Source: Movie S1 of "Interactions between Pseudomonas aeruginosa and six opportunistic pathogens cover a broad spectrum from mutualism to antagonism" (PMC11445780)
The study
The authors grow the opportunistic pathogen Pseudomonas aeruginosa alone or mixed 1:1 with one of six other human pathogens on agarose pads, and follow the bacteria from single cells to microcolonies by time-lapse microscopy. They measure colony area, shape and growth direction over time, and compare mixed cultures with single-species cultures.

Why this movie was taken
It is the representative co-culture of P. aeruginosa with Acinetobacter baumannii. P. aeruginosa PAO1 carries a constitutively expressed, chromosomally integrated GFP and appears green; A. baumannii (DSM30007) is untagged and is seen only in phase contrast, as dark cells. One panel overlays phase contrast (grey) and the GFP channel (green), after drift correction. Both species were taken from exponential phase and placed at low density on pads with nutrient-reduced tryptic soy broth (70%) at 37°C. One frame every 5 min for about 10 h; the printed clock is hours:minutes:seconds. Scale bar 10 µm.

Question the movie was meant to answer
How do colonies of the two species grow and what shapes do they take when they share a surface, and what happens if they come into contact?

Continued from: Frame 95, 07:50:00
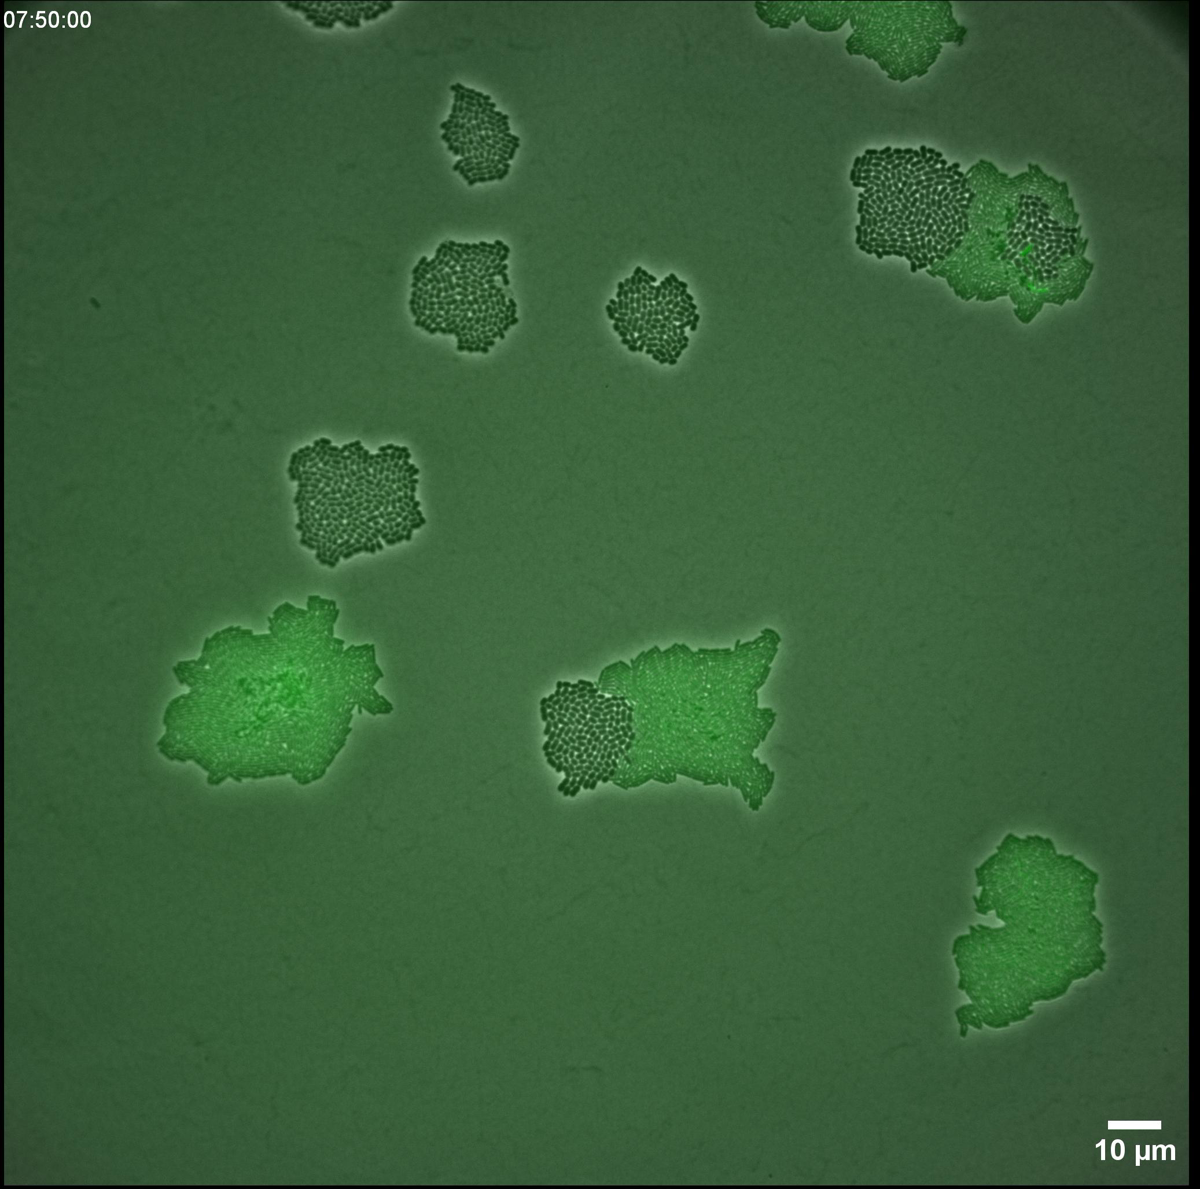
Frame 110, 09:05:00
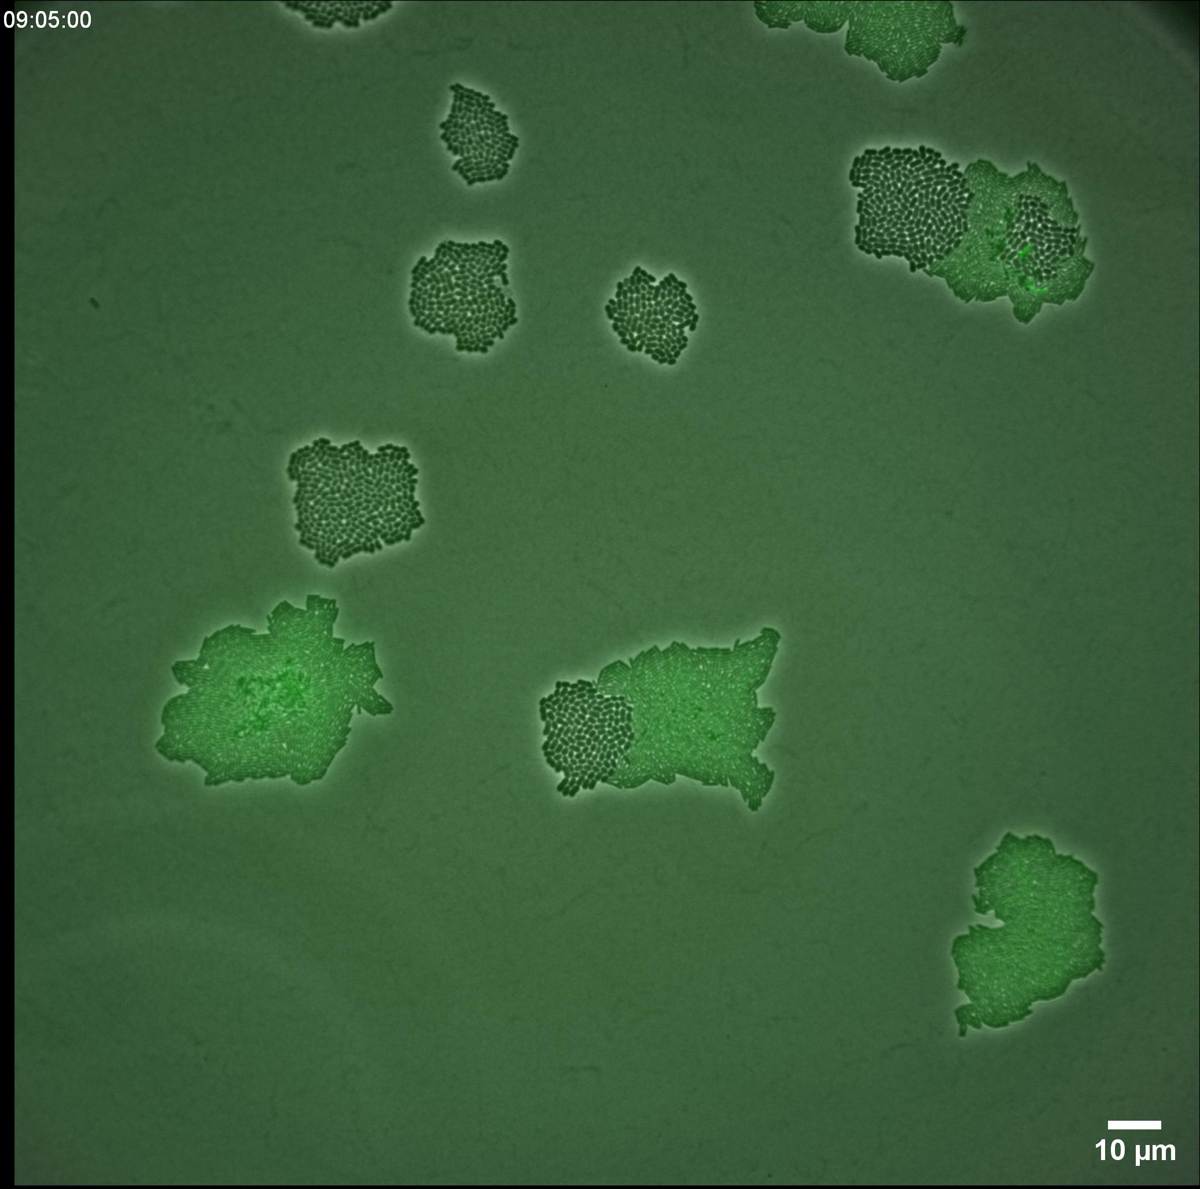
Both species are now essentially in growth arrest. Over 75 minutes, P. aeruginosa edges advance by well under a micrometre and area rises by about 1% or less. Free surface still surrounds every colony, so lack of room cannot be what stops them. A limit shared across the pad, such as oxygen or nutrients, remains most likely, although accumulated waste or signals could contribute.

P. aeruginosa rods still rearrange slightly within their footprint. The band between the two A. baumannii patches at the first contact looks more mottled, probably because crowded rods are tilting or overlapping there, as in the hooked-tip colony. GFP dims by a further 10–20% although area no longer rises, so dilution cannot explain this late loss; bleaching or slow breakdown probably does.

A. baumannii cells remain phase-dark and in place, touched or isolated. The second-contact border holds and wrapping stays partial, so long contact produces no visible lysis and moves no patch.

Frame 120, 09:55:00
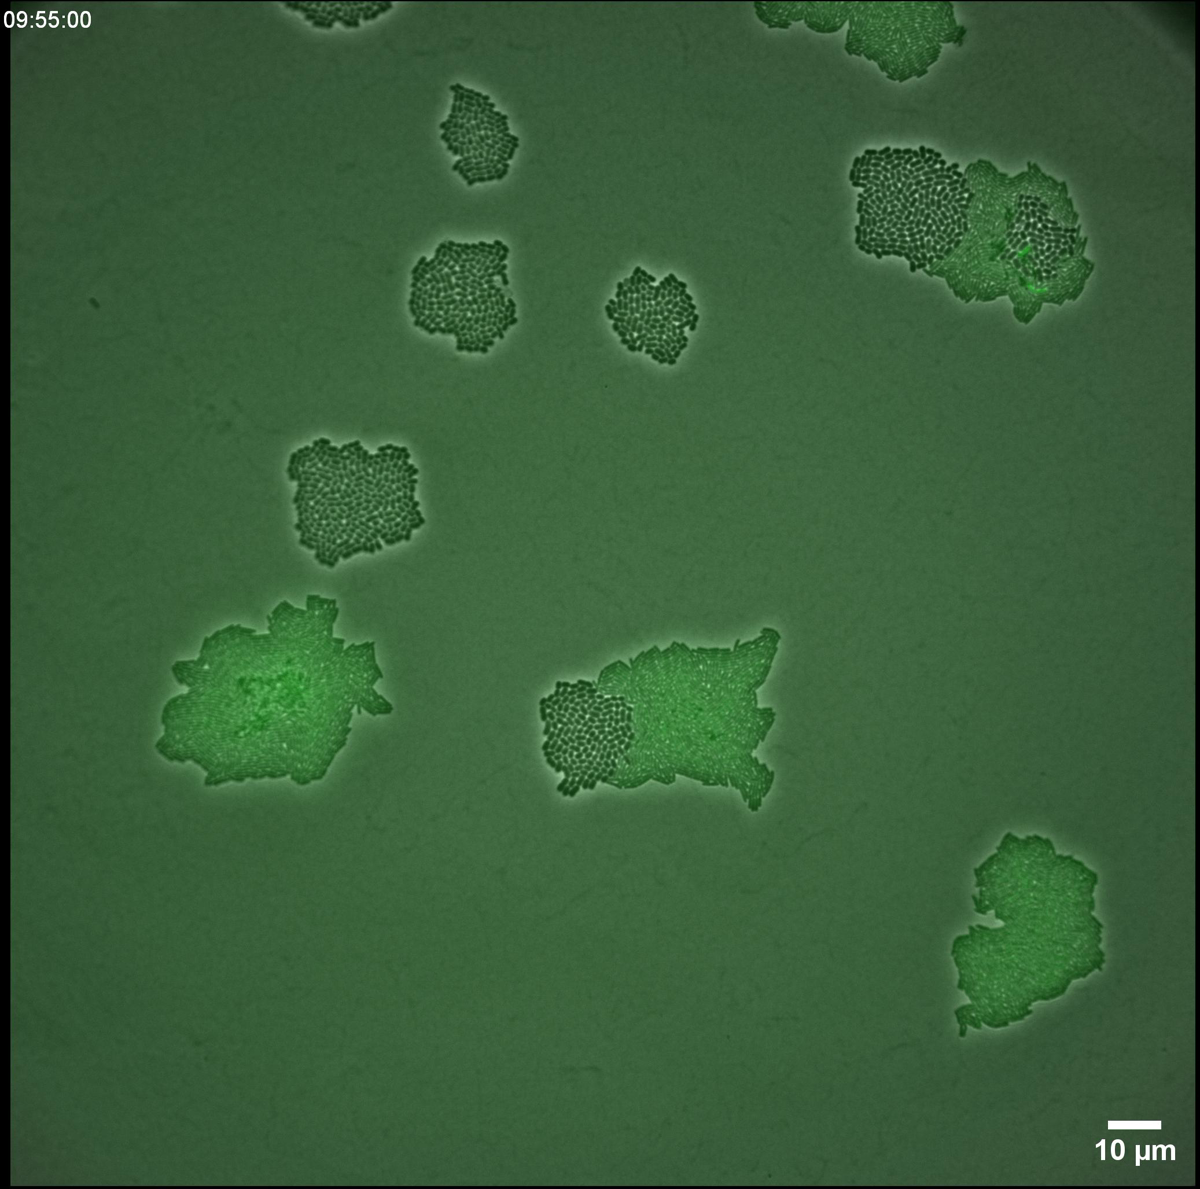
Both species remain in growth arrest, and no edge moved measurably in these 50 minutes. P. aeruginosa corners and flanks stay where they were, and so do the crescent colony's notch and the hooked tip, so the slow creep has stopped or fallen below detection. Its mottled overlapping centre and the bright rods among the enclosed A. baumannii cells also keep their pattern, so rearrangement within the colonies has faded too. This fits the idea that growth pressure, rather than active motility, drove those movements. Persistent GFP shows that P. aeruginosa cells are still intact, but the protein is stable, so it says little about their current metabolism.

A. baumannii cells stay phase-dark and in the same arrangement, touched or isolated, and both shared borders hold. Contact has thus redirected P. aeruginosa growth without visible lysis at the borders. The few P. aeruginosa rods wedged among A. baumannii cells since early in the first contact have not spread further inward. Why A. baumannii stopped hours earlier, through oxygen or nutrient limitation or a diffusible inhibitor, cannot be settled without its monoculture.

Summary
Each lineage grew by elongation and fission in a thin sheet, with cell shape and attachment setting colony form. Both species accelerated to 02:30, when *A. baumannii* doubled in about 25 minutes and *P. aeruginosa* in about 30. Short, variously oriented *A. baumannii* cells folded from chains into compact patches, while longer *P. aeruginosa* rods aligned, buckled and pushed out corners. One pair of colonies touched by about 00:15 and another at about 03:00. Both species began slowing shortly after 02:30. *A. baumannii* nearly stopped by 03:20–03:40 and held its outlines to 09:55, touched or isolated. *P. aeruginosa* continued, doubling in about 80 minutes until 04:25, two and a half hours by 05:00 and about four hours by 06:00, and had nearly stopped by 07:50. Meanwhile it filled gaps, curved around immobile *A. baumannii* and probably began layering in one colony from about 06:00. One isolated, slow-growing unlabelled pair was lost, the first cell at 02:15 and the second by lysis from 03:20.

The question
The movie answers the question partly. Shape is clear: *A. baumannii* forms compact, rough-edged patches, while *P. aeruginosa* forms angular, lobed sheets (02:05, 04:25). On contact, the species meet at a stable border. *P. aeruginosa* spreads along it, partly wraps one patch and almost surrounds the first-contact cluster (04:25 to 09:55). Mixing is slight: one narrow file of *P. aeruginosa* rods wedges among the cells of that cluster from about 02:15 and spreads no further. *A. baumannii* patches are not visibly displaced or lysed, apart from an edge cell that is tilted, so contact mainly redirects growth. The movie cannot show whether *P. aeruginosa* slows *A. baumannii* at a distance, because the monoculture is absent, or whether arrested cells remain viable. With so few contacts, mild contact inhibition cannot be excluded.

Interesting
First, *A. baumannii* arrests hours before *P. aeruginosa*, with free surface left. Because both begin slowing together, falling oxygen or nutrients that *P. aeruginosa* tolerates longer seems likelier than contact inhibition; confidence in the timing is high, in the cause low. *P. aeruginosa* does not always outlast its partner: in the study's *Burkholderia cenocepacia* movie, an isolated *P. aeruginosa* colony slows sharply at about 02:15 while the partner spreads on. Diffusible inhibition remains possible but varies by strain: in cross-streaks, one of four *P. aeruginosa* strains inhibited *A. baumannii* (PMC10967770). Monocultures, oxygen sensors, fresh-medium perfusion and conditioned pads would separate these.

Second, constitutive GFP brightens until about 02:30, then loses more than half its intensity by 04:25. Total signal per colony stays nearly flat from 03:40 while area grows, and wedged rods that hardly grow stay brighter, so dilution of a fixed pool probably dominates. GFP needs oxygen to mature (PMC10623331), so hypoxia could halt its renewal; lower expression could too. Bleaching or breakdown adds to it, since dimming continues after growth stops. Confidence in dilution is moderate, in hypoxia low. An oxygen-independent reporter and fewer exposures would test it.

Third, the lost unlabelled cells had lengthened to about 4 µm with a single division, and *P. aeruginosa* was still some 6 µm away when the second lysed. I am fairly sure of that lysis and that it was not contact killing; a prior defect seems likelier than a diffusible toxin. Viability dyes and many replicates would help.

